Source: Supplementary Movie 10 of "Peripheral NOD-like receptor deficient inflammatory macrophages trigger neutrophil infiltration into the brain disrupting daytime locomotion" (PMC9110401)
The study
The authors use zebrafish larvae carrying a mutation in nlrc3l, a NOD-like receptor gene whose loss was already known to cause inflammation, to ask whether immune cells can affect the brain and swimming behaviour. Homozygous mutants are compared with their heterozygous and wild-type siblings.

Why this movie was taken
It is the baseline control for a comparison with mutants. It shows a living heterozygous sibling (nlrc3l+/-) at 5 days post-fertilization, without a rescue transgene. Neutrophils are green (lyz:GFP); the grey background image is not explained in the text. There is a single panel, a maximum projection of 25 confocal slices covering 125 µm in depth, taken with a 20x objective in the brain region. One scan was taken every 30 s for 15 min; playback is 4 frames per second. The printed clock is minutes:seconds, so some movie frames may be repeats. Scale bar 50 µm.

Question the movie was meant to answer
Where are neutrophils in and around the brain of a control sibling, and how do they behave over 15 min?

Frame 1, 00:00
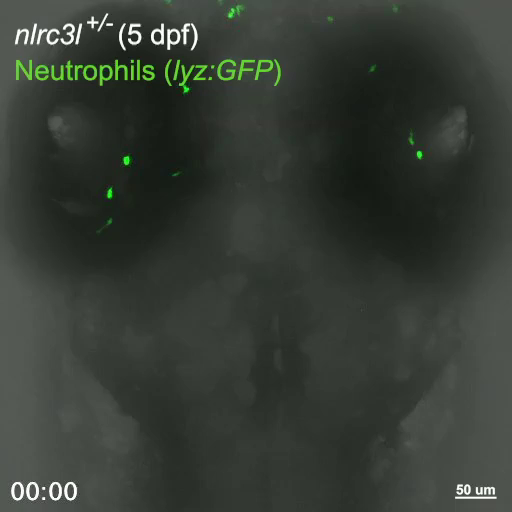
The system is the innate immune patrol of a larval zebrafish head, seen with the snout and the two dark, pigmented eyes at one end and the brain running back along the midline between and behind them. Neutrophils, reported by GFP from the lysozyme promoter (which in other work also marks some macrophages [PMC1877083]), are fast amoeboid cells that crawl by actin-driven protrusion or travel in blood. In a healthy larva few are expected in brain tissue, and injury, microbes or inflammatory signals recruit more; the brain is not wholly barred, since this promoter has labelled some cells in the brain and retina of normal embryos [PMC1877083]. Loss of nlrc3l is known to cause inflammation without such a trigger. This sibling keeps one working copy, and in earlier work with another nlrc3l mutant line only homozygotes showed a phenotype [PMC9174460], so it probably sets a normal baseline.

At this moment the neutrophils are few and peripheral. About eight lie over or around the eyes and several more sit at the snout, while the brain behind the eyes has no evident labelled cell. The projection flattens 125 µm of depth, so cells overlying the eyes could be in skin, around the eye, in the retina or deeper. Some are compact and rounded, while one near the rear of an eye is stretched with a thin extension, a shape suggestive of crawling; only later frames can show whether it moves.

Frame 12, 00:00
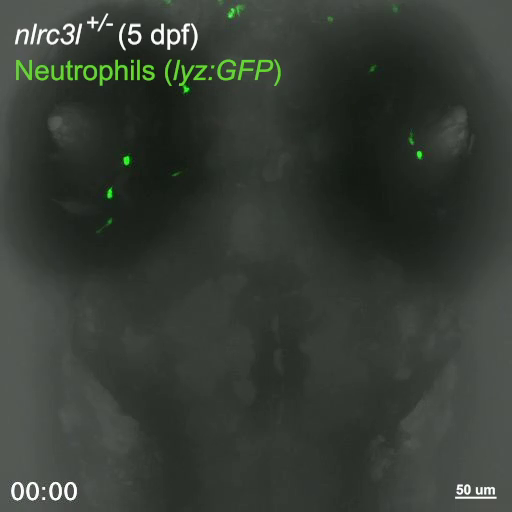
The neutrophils have not changed because no biological time has passed: the printed clock still reads 00:00, so these are repeats of the first scan. Every labelled cell around the eyes and at the snout keeps its place and outline, including the stretched cell near the rear of one eye, and the brain behind the eyes still shows no evident labelled cell. This stillness therefore says nothing about whether the cells are resting or patrolling. In uninjured larvae of this age, neutrophils wandering in the head averaged about 6 µm per minute in other work [PMC8453019], so a cell moving at that pace should shift by about 3 µm, a fraction of its length, between 30-second scans, and real motility should become readable once the clock advances.

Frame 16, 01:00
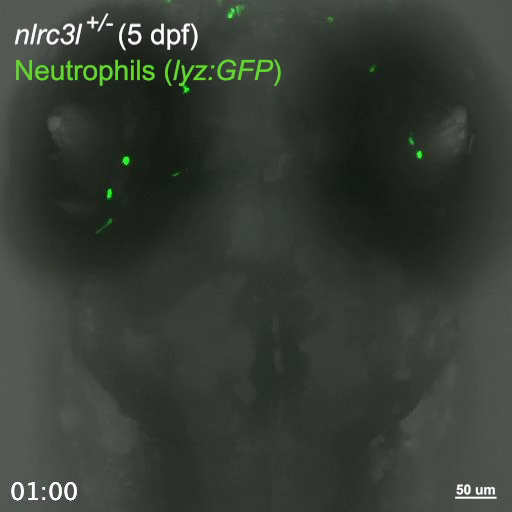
The neutrophils around the eyes are changing shape but barely travelling in this first minute. The bodies of the compact cells over both eyes shift by no more than a micron or two, well short of the several microns expected of crawling cells. An oval cell over one eye loses the short point it held toward its rounded neighbour and becomes blunt, and a cell beside the other eye draws in its thin extension. The stretched cell evens out into a slender strand, its far tip reaching only a little further, so its shape no longer argues for crawling by itself. Probably actin is still remodelling their edges without sustained front-to-rear polarity, as expected where no strong chemoattractant gradient is present; a minute is too short to rule out slow patrol.

One small labelled cell at the front margin of the head dims by 00:30 and is gone by 01:00 without shifting sideways. That fits a cell sinking out of the imaged depth better than one crawling away within the plane, though departure in blood is not excluded. No labelled cell appears in the brain behind the eyes.

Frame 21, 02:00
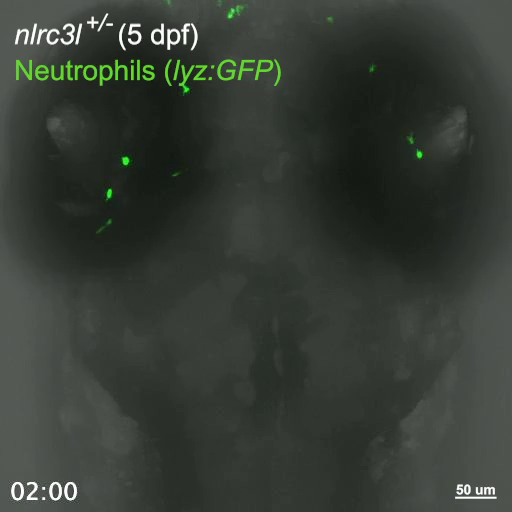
The neutrophils keep probing their surroundings without leaving their posts: two minutes in, the compact cell bodies around both eyes have still moved hardly more than a micron or two. Their edges are more active. In the close pair over one eye, the upper cell extends again toward the snout at 01:30 and spreads into short, forked processes by 02:00, reversing its earlier retraction; these point away from its partner. The rounded partner instead puts out a short point toward the upper cell by 02:00, though a projection cannot show whether they touch. Over the other eye, the oval cell puts out a small tail by 01:30 from the end opposite the point it has just lost, so its protruding pole has reversed. The slender cell behind it thins along its middle while both ends hold their places.

Extension and withdrawal without net travel fits local actin turnover with no lasting front, probably in cells held by adhesion or confined by tissue. The missing cell at the head margin has not returned, and the brain behind the eyes still contains no evident labelled cell, so nothing here suggests recruitment into it.

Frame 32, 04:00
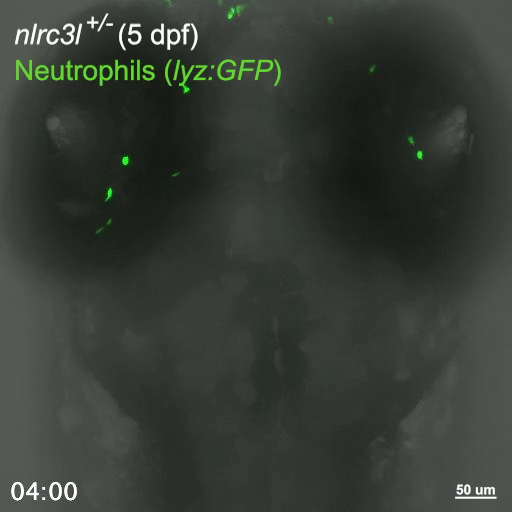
The neutrophils go on extending and withdrawing processes in place, and one repeatedly shows that it has no settled front. The oval cell over one eye reaches about 7-9 µm from its end nearer the rounded neighbour at 03:00, has withdrawn by 03:30, and by 04:00 extends a tail from the opposite end, while its body hardly shifts. A crawling neutrophil normally keeps one leading edge, so this second swap between poles probably reflects competing actin-rich protrusions along a confined axis, without a dominant guidance cue.

Over the other eye, the upper cell of the close pair draws its forked processes back into a compact body. Its rounded partner points toward it again at 03:00 and has withdrawn by 03:30, so this reach led to no lasting approach. The slender cell's middle fades until its two ends look almost separate; they may be joined by a very thin bridge or be two adjacent cells. The snout group remains, and no labelled cell has entered the visible brain region behind the eyes.

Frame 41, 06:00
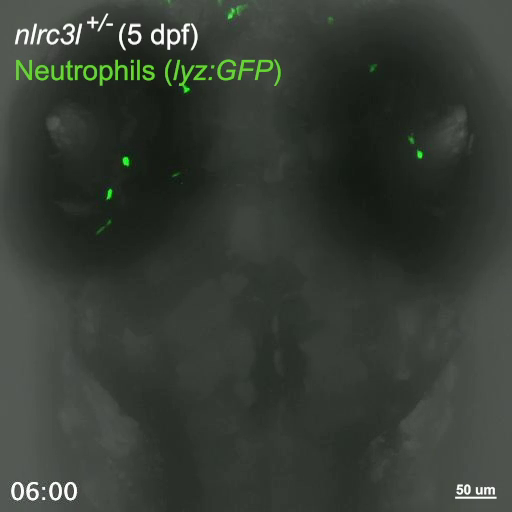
The compact neutrophils remain in a probing, non-migrating state, and six minutes of stationary bodies makes steady crawling unlikely for those over the eyes. The oval cell withdraws its rear tail by 05:00, sends it out again from the same end by 05:30, then shortens it by 06:00. One pole can therefore be reused, but no protrusion lasts long enough to pull the body along. Its rounded neighbour, the quietest cell so far, also becomes angular at 05:30 and slightly elongated by 06:00, while its centre shifts only a micron or two. Probably actin pushes the edge out and actomyosin contraction draws it back, without the stable polarity that a strong attractant would impose.

The slender cell behaves differently. Its two ends look joined again along a thin strand, and since 00:00 the originally bright near end has lost over a third of its signal while the far part has gained about half, with the total nearly unchanged. That favours one stretched cell slowly shifting its contents toward its far end over two adjacent cells, though overlap or a change in depth remains possible. The brain behind the eyes still shows no labelled cell, so the lack of entry continues in this sibling.

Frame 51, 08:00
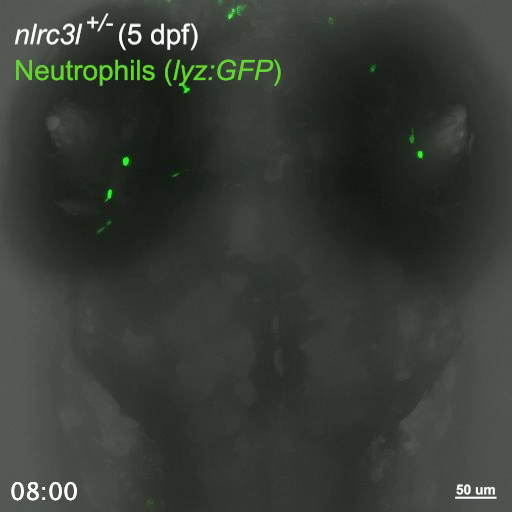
A labelled cell is coming into view beside the hindbrain, at the rear margin of the field and to one side. It begins as a faint, blurred glow at 06:30-07:00, becomes a recognisable soft spot by 07:30 and is clearer at 08:00, staying in almost the same place. A blur that sharpens where it stands probably means that the cell is rising into the imaged depth; crawling in from tissue just behind the margin, or delivery by blood, is also possible. The projection cannot show whether it lies outside the brain, so it is not evidence of entry.

The neutrophils over the eyes keep their posts. The oval cell is blunt at 07:00, then extends its rear tail again by 07:30 and keeps it at 08:00, so this pole is reused, perhaps because confinement or adhesion favours that axis. In the close pair, the upper cell sends a thin process of roughly 10 µm toward the snout, away from its neighbour, which argues against a lasting attraction between them.

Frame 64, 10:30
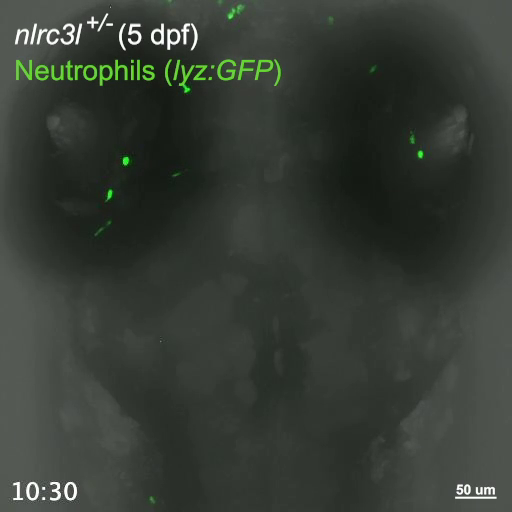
The new cell beside the hindbrain becomes brighter, sharper and more elongated but advances only a few microns in two and a half minutes, far less than a neutrophil crawling steadily would cover. Its gain in signal with so little sideways travel fits a cell still rising toward the imaged depth, perhaps while creeping in slowly from the rear margin; it still cannot be placed inside the brain.

The compact neutrophils over the eyes keep cycling in place. The oval cell shortens its rear tail, is blunt at 09:30, and regrows the tail from the same end by 10:00, so that pole is again favoured without pulling the body along. The slender cell pushes its far end out a few microns while its dimming near end stays put, so at this scale it stretches rather than travels, probably because that end is adherent or confined. In the close pair, the upper cell withdraws its snout-directed process. The brain gains no labelled cell; a pinpoint speck there at 10:30 is too small to count as one.

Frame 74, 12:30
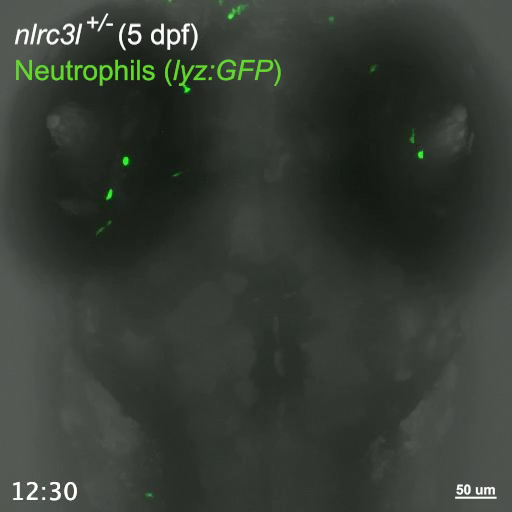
The cell beside the hindbrain now takes a clear crawling step. By 11:30 it has pushed a bright lobe ahead of its body, so that a front lobe and a rear lobe lie end to end; the rear lobe fades by 12:00 and is drawn in by 12:30, leaving a compact cell. This front extension followed by rear retraction is how a neutrophil advances. It carries the centre about 8 µm toward the head and slightly away from the midline in a minute and a half, about 5 µm per minute, close to the 6 µm per minute of wandering head neutrophils in other larvae [PMC8453019]. Active crawling therefore explains this step better than rising into the imaged depth. Its course does not lead toward the brain's midline, and its depth is still unknown.

The compact neutrophils over the eyes stay at their posts. The oval cell loses its rear tail by 11:00, regrows it from the same end by 12:00 and shortens it by 12:30, another cycle without travel. The slender cell draws its far end back a few microns, reversing its earlier stretch, while in the close pair the upper cell again sends a thin process toward the snout. The speck in the brain is gone by 11:00, as expected of noise, and no labelled cell has replaced it.

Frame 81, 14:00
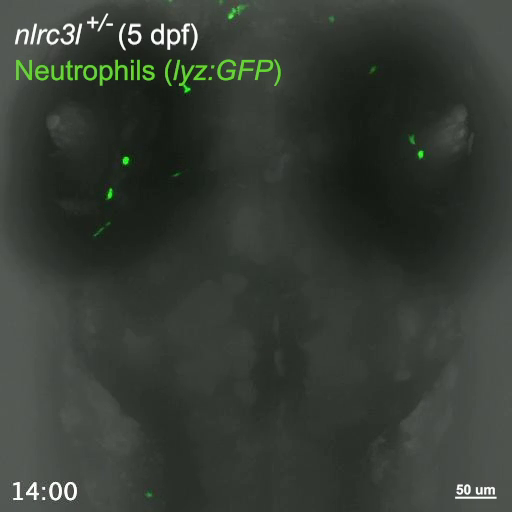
The cell beside the hindbrain has paused: after its step toward the head, it spreads briefly crosswise around 13:00-13:30, is compact again by 14:00, and its centre moves only about a micron from 12:30. This stop-and-go supports intermittent crawling without sustained guidance, rather than a directed approach to the brain.

Over the eye, the oval cell switches poles again. By 13:00 it sends fine processes from its end nearer the rounded neighbour, tapers to a point there by 13:30, and has largely shortened it by 14:00, its body still in place. Its rear end has protruded far more often, so it shows a bias rather than a fixed front; both ends can protrude, probably along an axis set by confinement or adhesion. The slender cell pushes its far end out about 4-6 µm while its near end dims further, so its contents lean increasingly toward the far end. In the close pair, the upper cell withdraws its snout-directed process by 14:00, and its usually quiet rounded partner raises a short point toward the snout by 13:30 and loses it by 14:00.

No labelled cell appears within the visible brain region behind the eyes.

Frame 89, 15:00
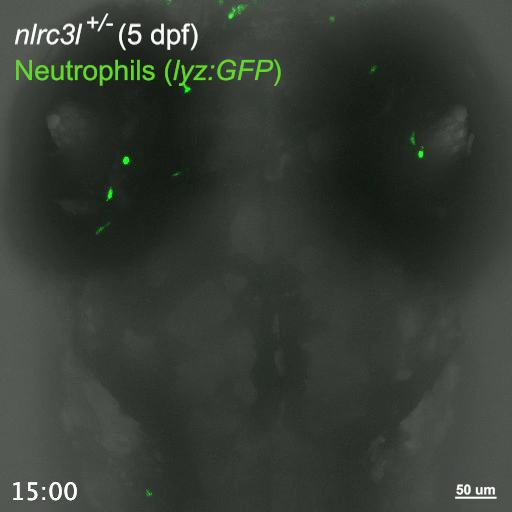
The neutrophils end the 15 minutes restless at their edges but held outside the visible brain region. One of them has changed its balance: the slender cell over one eye draws its far end back about 5 µm, mostly by 14:30, while its once bright near end shrinks and nearly fades and the far part thickens. Most of its labelled material now lies in the far part, with its centre about 8 µm along its own axis from where it began, and its summed signal is almost the same as at 00:00. That probably reflects a very slow, creeping transfer of the cell body, about half a micron per minute, although tilting within the imaged depth could contribute. The oval cell regrows a short rear tail by 14:30 with its body in place, so both poles stay usable. In the close pair, the upper cell again extends a thin process toward the snout, and a tiny labelled point appears beside its rounded partner, on the side where that cell raised a point earlier, so it is perhaps the tip of a fine process.

The cell beside the hindbrain becomes angular and shifts only about 1-2 µm toward the head, which fits probing or a slow restart after its pause.

No labelled cell was seen entering the brain region, which fits intact restraint with one working nlrc3l copy. One larva over 15 minutes cannot exclude rare entry, and only the comparison with mutants can test the gene's role.

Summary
Neutrophils, reported by lyz:GFP, form a sparse innate patrol in this larval head. They move by pushing out actin-rich protrusions and contracting behind them. Travel needs one lasting front, and entry into tissue usually follows inflammatory signals.

At 00:00 about eight labelled cells lay over or around the eyes and several at the snout, with none evident in the visible brain region behind the eyes. Through 15:00 the compact cells over the eyes remade their edges, but their bodies ended within about 2 µm of where they began. The oval cell swapped protruding poles by 01:30, again between 03:00 and 04:00, and again at 13:00, with its rear end used most often. The slender cell repeatedly stretched and shortened while its labelled contents shifted about 8 µm toward its far end. This probably reflects competing protrusions in adherent or confined cells that lack a strong guidance cue.

One cell at the front margin of the head dimmed at 00:30 and was gone by 01:00, probably sinking out of the imaged depth. Another came gradually into view beside the hindbrain from about 06:30, took one clear crawling step of about 8 µm from 11:00 to 12:30, paused until 14:00, then shifted slightly. No labelled cell was seen entering the visible brain region.

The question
In this control sibling, neutrophils were mainly around the eyes and at the snout, with none evident in the visible brain region behind the eyes. Most probed in place for 15 minutes; one cell beside the hindbrain moved intermittently. The frames at 00:00, 06:00 and 15:00 show the stable distribution, and those from 06:30 to 15:00 show the late arrival. The companion movie of an nlrc3l mutant, imaged the same way, has many labelled cells in and around the brain region, one travelling about 100 µm in 15 minutes, so this imaging could have shown such cells here.

The movie answers clearly for projected position and short-term behaviour, but only partly for anatomy. Flattening 125 µm hides whether cells lie in skin, vessels, eye or brain, and deeper brain may be unsampled. One larva cannot establish a typical baseline or the effect of nlrc3l.

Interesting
First, these cells are unusually still: the oval cell protrudes from alternate ends while its body stays put, whereas neutrophils in uninjured heads of this age averaged about 6 µm per minute elsewhere [PMC8453019]. Its polarity may be unstable or its body trapped. The switching is clear; the cause is a guess. An F-actin reporter in neutrophils with a vessel marker, followed by a local attractant or nearby wound, could separate these.

Second, the slender cell's near end fades as its far part brightens, with the summed signal nearly constant (00:00-15:00). Its body may be creeping along a narrow space, it may be tilting in depth, or it may be a macrophage, since this promoter labels some [PMC1877083]. I am fairly sure of the redistribution, but not of its cause or the cell's identity. Faster z-resolved imaging with vessel and macrophage reporters would test this.

Third, the cell beside the hindbrain advances by front extension and rear retraction, pauses and shifts again. This could be intermittent surveillance outside the brain; I have good confidence in the movement and low confidence in the location. Longer three-dimensional tracking with brain-surface and vessel markers in several larvae would test it.

